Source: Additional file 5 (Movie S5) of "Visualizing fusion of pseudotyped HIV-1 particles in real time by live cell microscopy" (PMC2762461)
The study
The authors make HIV-1 particles carrying the envelope protein (Env) of ecotropic murine leukemia virus, with one fluorescent protein on Env and another on the matrix (MA) domain of Gag, which lines the inside of the viral membrane. They film single particles meeting living cells to study virus entry at the plasma membrane.

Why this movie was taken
It is a single-particle, live-cell recording at high time resolution. Particles with Env.YFP (green) and MA.mCherry (red) were bound to fibronectin-coated glass, and DFJ-8 cells, which carry the receptor for this Env, were allowed to settle on top at 37°C. Particles with both labels look yellow to orange; some spots carry only one label. The cells themselves are not labelled. Single panel, two-colour epifluorescence overlay; a circle marks the particle of interest. Acquisition began when cells attached to the glass, at 0.76 frames/s (about 1.3 s apart); this section covers about 38 s. No printed clock or scale bar.

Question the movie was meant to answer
How do the Env and MA signals of an individual particle behave over time during contact with a cell?

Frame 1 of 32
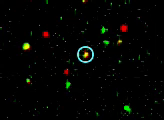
The circled HIV-1 particle is still intact by its labels: Env.YFP and MA.mCherry sit together in one small spot, as expected when envelope and matrix share a viral membrane. MA extends slightly to one side of Env, but several other double-labelled particles show a similar offset, so this is probably channel misalignment rather than separation.

Env projects from the viral membrane as trimers of a receptor-binding subunit (SU) and a fusion subunit (TM), while MA lines the inner face. From other work, ecotropic Env binds the cationic amino acid transporter CAT-1, and this triggers TM to refold and merge the viral and cell membranes. Env then becomes part of the cell membrane and can spread within it, while internal proteins gain access to the cytosol. Fusion should therefore part the two labels, whereas simple binding or uptake of a whole particle should keep them together, at least at first.

Neighbouring spots are mixed. Some carry both labels; MA-only spots are probably particles with little or no Env, and Env-only spots may be Env-bearing vesicles lacking Gag. These spots are single-labelled from the outset, so they cannot by themselves indicate fusion here. The DFJ-8 cell is unlabelled, so receptor contact at the circled particle is presumed, not seen.

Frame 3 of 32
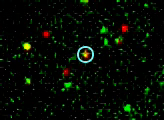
The circled particle still holds Env and MA together, so nothing in these 2.6 s or so indicates membrane fusion. Env.YFP looks slightly stronger and then slightly weaker relative to MA.mCherry, but a double-labelled neighbour fluctuates just as much, so this is flicker rather than Env loss. If fusion had released Env into the cell membrane, its signal should drop and stay low while MA, at least briefly, remained.

The particle and its neighbours also keep their places, as expected of virions held by fibronectin on the glass. A DFJ-8 cell could be touching the particle without moving it, so immobility neither shows nor excludes receptor binding.

Faint speckles in the YFP channel multiply across the field. They appear far from any particle and change from frame to frame, so they are not Env spreading from this virion. Camera noise or display scaling is likely; weak autofluorescence from a settling cell is possible but unproven.

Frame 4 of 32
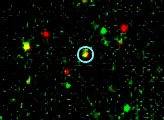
The circled virion has not visibly changed state: Env.YFP and MA.mCherry still share one spot, so its envelope and matrix are most simply read as still joined in an unfused particle. Env is somewhat brighter again over this 1.3 s. That recovery weakens any reading of the earlier dip as fusion, because Env that had spread into the DFJ-8 membrane would be unlikely to gather again at the same point.

A faint extension of Env to one side of the particle is not convincing as Env flowing into a cell. The bright double-labelled neighbour shows a similar fringe on the same side, and dim double-labelled particles also change shape between frames, as expected when few YFP photons compete with noise. The virion stays in place, so whether its Env has already engaged CAT-1 remains unknown.

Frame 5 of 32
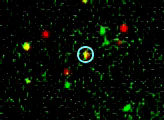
The circled virion remains in its pre-release state: Env.YFP and MA.mCherry still overlap at the same place, with MA keeping its slight offset. The faint one-sided Env extension of the previous frame has not grown or moved outward. It is gone, and Env now forms a narrow streak across the particle, which supports reading it as noise. Env diffusing in a cell membrane should dim and disperse rather than reshape within the same spot.

A dim double-labelled neighbour, beside the bright MA-only particle, now shows MA with much less Env. That is the pattern fusion would give, but its Env was near the noise level to begin with, so one frame is not enough; the loss would have to last. Likewise, the thin link between two Env-only spots is no brighter than the speckle elsewhere, so it does not show vesicles joining or Env passing between them.

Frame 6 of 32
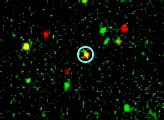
The circled virion still shows no sign of fusion: Env.YFP and MA.mCherry overlap in a compact, stationary spot, and Env has not fallen relative to MA. Weak Env wisps now reach to one side, but they are as faint as the surrounding speckle. Env entering a cell membrane should also drain the particle's core, which stays strongly double-labelled.

The dim neighbour beside the bright MA-only particle answers the question left by the previous frame. Its Env is back at the same place, now stronger than its MA, so the brief loss was not fusion. Merging of viral and cell membranes is effectively one-way, and dispersed Env would not be expected to reassemble there within 1.3 s. The link between the two Env-only spots has also vanished, leaving them separate, as expected of independent vesicles.

For particles this dim, only an Env loss that persists over several frames while MA remains would be persuasive.

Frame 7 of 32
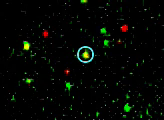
The circled virion still keeps Env.YFP and MA.mCherry together, so its envelope and matrix have not visibly parted. The faint Env wisps beside it have gone while its double-labelled core remains strong. Speckle has thinned across much of the field at the same time, so the wisps probably belonged to that fluctuating background rather than to Env moving into a DFJ-8 membrane.

The dim double-labelled neighbour next to the bright MA-only particle has lost most of its Env signal again, but its MA is weak too. Loss of Env into a cell membrane should at first leave MA behind, so a drop in both labels fits low photon counts or a small shift in focus better than fusion. This particle has already dimmed and recovered once, and only a lasting loss would reopen the question. The virions still hold their places on the fibronectin, and CAT-1 engagement remains untested.

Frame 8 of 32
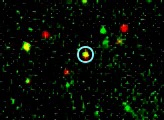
The circled virion remains unfused by its labels: Env.YFP and MA.mCherry still share a compact, stationary core. A little more MA shows along one edge, but this is the same offset as before and Env has not drained away. The dim double-labelled neighbour beside the bright MA-only particle has regained both labels, so its paired dimming was flicker or focus rather than Env loss through fusion.

YFP-channel speckle has risen again, and it is now densest around and beyond the brightest Env-only spot, well away from the circled virion. Purely uniform camera noise would not favour one region, so weak autofluorescence from a settling DFJ-8 cell becomes somewhat more plausible, though it needs to persist there. The streak leaving that Env-only spot merges with this speckle. It could suggest Env spreading in a membrane, but with the spot still bright and only one frame to go on, chance overlap is the safer reading.

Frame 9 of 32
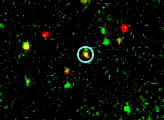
The circled virion still keeps Env.YFP and MA.mCherry in one stationary core, so fusion is not evident. Env looks weaker relative to MA, with a faint Env patch to one side. Env draining into a cell membrane could begin this way, but the double-labelled particle at the field edge shifts toward MA just as much, while the MA-rich neighbour nearest the circled virion gains Env. Opposite changes in separate particles within 1.3 s fit YFP photon noise better than shared biology, so the dip matters only if it lasts.

The streak leaving the brightest Env-only spot has gone and the spot remains bright and compact, which weakens the idea of Env spreading there. Speckle stays comparatively dense beyond that spot, and a thin, broken arc of YFP-channel signal now borders part of this region. Together they modestly favour weak autofluorescence from a DFJ-8 cell, with the arc possibly its margin, but aligned noise could look similar, and nothing shows a cell reaching the circled virion.

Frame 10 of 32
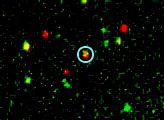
The circled virion may be starting to lose Env, although it has not visibly fused. Env.YFP has weakened again relative to MA.mCherry, leaving a patchy mixed core with an MA-only edge, so the dip now spans two frames. The faint Env patch beside it has gone rather than spreading. MA holds its place, as it would at first if Env were diffusing into a DFJ-8 membrane.

Other particles still argue for caution. The MA-rich neighbour nearest the circled virion gained Env last frame and now shows almost none, while the dim neighbour beside the bright MA-only particle and another double-labelled particle have gained Env. General YFP bleaching would not brighten some particles, so photon noise remains the simplest explanation. The decline needs to continue to count as fusion.

The broken arc has not persisted, which weakens its reading as a cell margin. Speckle still favours that side of the field, so weak cell autofluorescence remains possible there.

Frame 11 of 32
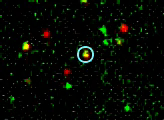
The circled virion has not lost its Env: Env.YFP is strong again over MA.mCherry, at the same place and with the usual MA offset. The two-frame dip I flagged as a possible start of Env loss is therefore better read as flicker, because Env dispersed in a DFJ-8 membrane would not be expected to return to the particle's core.

A dim double-labelled particle well away from it now shows the most fusion-like change. Its Env has dropped sharply within 1.3 s, while a weak MA signal remains in place. Rapid dilution of Env into a cell membrane could do this, but this particle had brightened in Env only one frame earlier, and no Env spreads visibly around it. The brighter double-labelled virion nearby keeps both labels, so a general loss of YFP is unlikely. Low photon counts remain the simpler explanation unless Env stays low while MA persists.

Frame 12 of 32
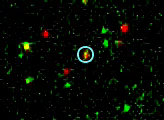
The circled virion still carries Env.YFP and MA.mCherry together, so its envelope and matrix have not visibly parted. Env has thinned to a narrow, weaker streak over MA, but it has looked like this before and recovered, so this single-frame dip does not indicate fusion.

The distant dim particle answers the question from the previous frame: its Env is back, now well above its MA, so the sharp drop was not Env lost to a DFJ-8 membrane.

The dim neighbour beside the bright MA-only particle now shows Env and MA side by side rather than overlapping. Env leaving a virion through fusion should dilute into the cell membrane, not sit as a patch next to MA, and both labels are near the noise level, so low photon counts are the likelier cause. Speckle remains denser around the brightest Env-only spot, keeping weak cell autofluorescence possible there, but no cell margin is visible.

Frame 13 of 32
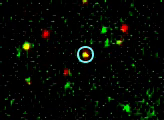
The circled virion still holds its Env: Env.YFP has gathered again into a strong, compact core over MA.mCherry, with a thin MA-only rim around it. The narrow Env streak of the previous frame was therefore flicker, since Env diluted into a DFJ-8 membrane would not be expected to refill the same spot. About 16 s into this section, nothing shows that the viral membrane has merged with a cell.

The dim neighbour beside the bright MA-only particle again has Env overlapping most of its MA, so the side-by-side look was not a true parting of envelope and matrix. The distant dim particle has lost some Env once more, but it has done so before and recovered.

YFP-channel speckle stays clustered beyond the brightest Env-only spot, now in patchy clumps. Its persistence on that side makes weak autofluorescence from a DFJ-8 cell a little more plausible, but the clumps keep changing shape and trace no cell margin.

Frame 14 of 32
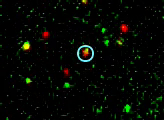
The circled virion shows another drop in Env.YFP relative to MA.mCherry, but this is not yet evidence of fusion. In one 1.3 s step, Env has gone from a compact core to a weaker patch toward one side of the particle, leaving much of the MA uncovered. Env escaping into a DFJ-8 membrane could start this way, yet equally deep dips here have already reversed. The virion's signal has shifted by less than its own width while its neighbours stay put. A slight tug from a cell could do this, but so could noise in locating so uneven a spot.

Other particles again change in different directions. The distant dim particle has regained Env over its MA, while the dim neighbour beside the bright MA-only particle has Env broken into fragments. The brightest double-labelled virion keeps both labels, so general YFP loss is unlikely and low photon counts remain the simplest cause. Env would have to stay low while MA persists.

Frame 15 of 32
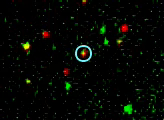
The circled virion may be starting to move, while its Env.YFP stays low for a second frame without a clear parting from MA.mCherry. Its MA signal has edged sideways by a fraction of the particle's width while its neighbours hold their places, so stage drift is unlikely. A DFJ-8 cell pulling on bound Env, or the virion loosening from fibronectin, could do this. MA is itself uneven and somewhat dimmer, however, so a displacement this small needs to continue before it counts as transport.

The remaining Env has switched to the opposite side of the MA spot. Env draining into a cell membrane should fade and spread, not change sides, so this looks more like noise in a weak signal. The brightest Env-only spots look stronger, which argues against field-wide YFP loss, and the dim neighbour beside the bright MA-only particle again shows Env gathered over part of its MA. Fusion remains undemonstrated, but the combination of low Env and possible motion makes the next frames informative.

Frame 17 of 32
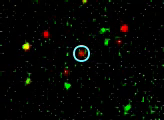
The circled virion now looks more like a particle losing its envelope than at any earlier point. Env.YFP has fallen in steps over about 2.6 s, from a clear patch to a narrow edge and now to faint flecks around an MA.mCherry spot. Env has been low for four frames, longer than any earlier dip. Fusion with a DFJ-8 membrane would let Env dilute by diffusion while some MA stays behind. No spreading Env is visible, though so little Env would soon fall below the background.

The virion has also shifted by roughly a third of its width while its neighbours stay put, so the motion suspected earlier is now more credible. A cell may be pulling on it, or it may be loosening from fibronectin.

MA has dimmed too, so defocus during movement remains possible. The dim neighbour beside the bright MA-only particle has just lost Env as well, and it has recovered before. The brightest double-labelled virion keeps both labels, arguing against general YFP loss. Fusion is plausible but needs Env to stay low.

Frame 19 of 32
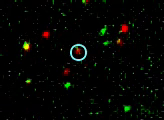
The circled virion is now moving: over 2.6 s its MA.mCherry has travelled more than half its own width, in two steps in the same general direction, while its neighbours stay put. This continued shift strengthens the earlier hint of motion. The particle has probably come free of its fixed position and is being carried by a DFJ-8 cell, perhaps by actin-driven flow of the cell surface or by uptake. Loosening from fibronectin remains possible.

Whether it has fused is less clear. Env.YFP rose slightly on the MA core midway, then fell back to faint flecks, and it stays at about a fifth of its early level. Env-only spots that began about as bright keep roughly 70 to 100% of theirs, so YFP bleaching cannot explain most of this loss. Some Env still travels with MA, which fits partial escape into the cell membrane, but MA is also dim, so a focus change during movement could contribute. The dim neighbour beside the bright MA-only particle has regained only about a third of its former Env, without moving and with its MA intact. Its loss is therefore unresolved rather than plain flicker.

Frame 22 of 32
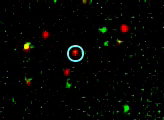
The circled virion now most probably has lost much of its Env, with MA left behind as a compact spot. Over 3.9 s, Env.YFP goes from flecks to a small patch at one edge of the particle, then almost nothing, while MA.mCherry becomes brighter than moments before and more compact. Env has stayed mostly low for about 10 s. The stronger MA weakens my earlier defocus explanation. YFP is fading elsewhere too, but Env-only spots that began about as bright keep roughly half to three quarters of their signal, against about an eighth here.

Env diluting into a DFJ-8 membrane after fusion would look like this, though no spreading Env is seen. Alternatives are YFP quenching in an acidifying endosome or SU shedding. From other work, functional YFP-tagged versions of this Env carry the tag in SU, outside the viral membrane (PMC5182179), so both could remove the signal without fusion.

MA also moves about another third to half of its width, while neighbours stay put, and is now about one and a half widths from its start. A cell carrying it, perhaps by actin flow, is likelier than simple loosening.

The dim neighbour beside the bright MA-only particle flickers but averages only about a third of its former Env, with full MA. It may also have lost envelope, or its weak YFP may be fading into the background, so persistence alone does not prove fusion.

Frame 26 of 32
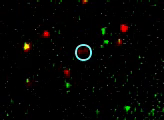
The circled virion's MA.mCherry has abruptly shifted back toward where the particle began, and it has become dim and stretched. For about 4 s MA stayed compact and moved little, nearly two widths from its start. In the last 1.3 s its centre jumped by about one particle width, reversing the earlier drift, and its signal spread to roughly twice its former width while neighbours held their places and kept their MA. A one-way ride on a DFJ-8 cell therefore no longer fits; recoil after a tether or protrusion let go is possible.

The band has two weak peaks rather than one even smear. The peak nearer the start lies where a faint MA patch, about a tenth as bright as the virion, had shown over the previous frames. A second MA source, either another dim particle or material left at the original site, therefore probably makes up part of the band. The identity of each peak is uncertain. Fast movement during the exposure, movement out of focus or partial MA release after fusion could add to the dimming, but MA free in the cytosol should disperse rather than form a narrow band.

Env.YFP flecks returned briefly at the MA spot, then became undetectable. Env therefore remains low, consistent with fusion but not proving it. Recovery of one compact, bright MA spot would favour motion over release.

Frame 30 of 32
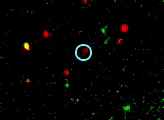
The circled virion's MA.mCherry has drawn back into one compact, though still dim, spot, while its Env.YFP stays nearly undetectable throughout these 5 s. The two-peaked band lasted about 2.6 s, with its stronger MA at first on the side toward which the virion had been drawn. Over the next 2.6 s MA gathered on the opposite side, about half a particle width away, at the site of the faint patch seen earlier and close to where the virion began. The virion may have sprung back there, or the signal may have faded at one MA source while it strengthened at the other; these frames do not tell which.

Recompaction argues against complete release of MA into the cytosol. The spot has well under half of its initial MA, so partial MA loss after fusion remains possible, as does movement out of focus. MA-only neighbours have kept their brightness, so mCherry bleaching is not the cause.

Persistently low Env beside remaining MA still supports fusion, and Env-only spots of similar starting brightness are still visible. The dim double-labelled neighbours, however, now also show little Env over largely preserved MA, without moving. They too may have lost envelope, or weak YFP may be sinking below the background. No spreading Env is seen and low MA makes residual Env harder to exclude, so fusion is the favoured reading, not proof.

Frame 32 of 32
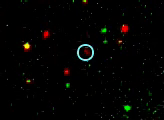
The circled particle ends this section as a dim MA.mCherry spot almost without Env.YFP. A single Env fleck appeared at its edge and vanished within 1.3 s, as brief as the background speckle. Fusion remains the favoured reading: Env has stayed mostly low for over 20 s, whereas earlier dips recovered within a few frames. Env-only spots that began about as bright have faded but still hold roughly a third to two thirds of their signal. The dim double-labelled neighbours are a warning, because they regain only a trace of Env while keeping most of their MA. Either they too lost envelope, or weak YFP has dropped below the background.

MA has shifted about another third of its width while neighbours barely move, and it now lies less than half a width from where the virion began. The path is therefore out and back, not sustained carriage. A DFJ-8 cell may have tugged the particle and let it recoil, but the spot also coincides with the faint MA patch seen when the virion was displaced, so it could be a second MA source.

MA is still faint, at about two fifths of its first level, while MA-only neighbours remain bright, so general bleaching does not explain it. Partial MA release after fusion or movement out of focus could. Uptake of a whole virion with YFP quenching also remains possible, since neither dispersing Env nor contents reaching the cytosol has been seen.

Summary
The particle's Env should bind CAT-1 on a DFJ-8 cell and merge viral and cell membranes. Env can then spread into the cell membrane, while some MA may remain at the entry site. For about the first 16 s (frames 1–13), the circled virion stayed put with Env.YFP and MA.mCherry together. Its Env dips recovered, the last ones less fully. From about 17 s (frame 14), Env fell to under a fifth of its early level by about 21 s (frame 17), and afterwards returned only in traces. Motion began as Env declined, while neighbours held still.

MA moved nearly two particle widths by about 30 s (frame 24). Near 33 s (frame 26) it jumped back as a dim band with two peaks, then recompacted. It ended at about two fifths of its initial brightness, less than half a width from its start. The path was therefore out and back, unless the final spot is another MA source: a faint MA patch already lay there while the virion was displaced.

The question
Partly answered. Env and MA stay together at first (frames 1–13). Env then declines patchily (14–17) and stays low, while MA persists and dims late (26–32). This order is what fusion predicts, and it is the favoured reading. The study's companion recording of a fusion event shows the same order, with Env and then punctate MA fading, but there both fade in place.

YFP fades across the field, but Env-only spots of similar starting brightness keep roughly 70 to 100% of their signal at frames 17–19, against about 18% here, so bleaching explains little of this drop. Two dim, stationary double-labelled particles also end with little Env over largely preserved MA. They may have lost envelope too, or faint YFP may vanish below the background; Env loss with MA retention is therefore not unique to the circled virion.

No spreading Env is seen and cell contact is invisible. From other work, functional YFP insertions in this Env lie in SU (PMC5182179), so SU shedding or acid quenching could mimic fusion. Ecotropic virus entry generally needs endosome acidification (PMC3523128), so uptake is a serious alternative. Movement out of focus also remains possible.

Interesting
1. The virion starts moving as Env falls, then its MA appears back near the start. A cell may tug it through bound CAT-1 and cortical actin and then let it recoil. The outward motion is fairly certain; its cause, and whether the same particle returned, are not. Label membrane and actin, image faster, then compare latrunculin, receptor-negative cells and fusion-defective Env.

2. MA outlasts Env and dims later, while MA-only neighbours stay bright. Matrix may stay at the entry site, then partly detach after fusion. I have low to moderate confidence, because defocus could dim it and two MA sources may be mixed. Add a capsid or content label, image in three dimensions, and include a pH-insensitive Env tag.

3. Faint YFP-channel speckle stays denser around and beyond the brightest Env-only spot, even as it fades overall. Weak cell autofluorescence could cause this, or Env already spread in a cell membrane: the study's slower companion recording shows a diffuse, cell-shaped Env haze building up over minutes. Confidence is low, since no stable margin appears here. Image cells without virus, then add a membrane dye and unlabelled particles.

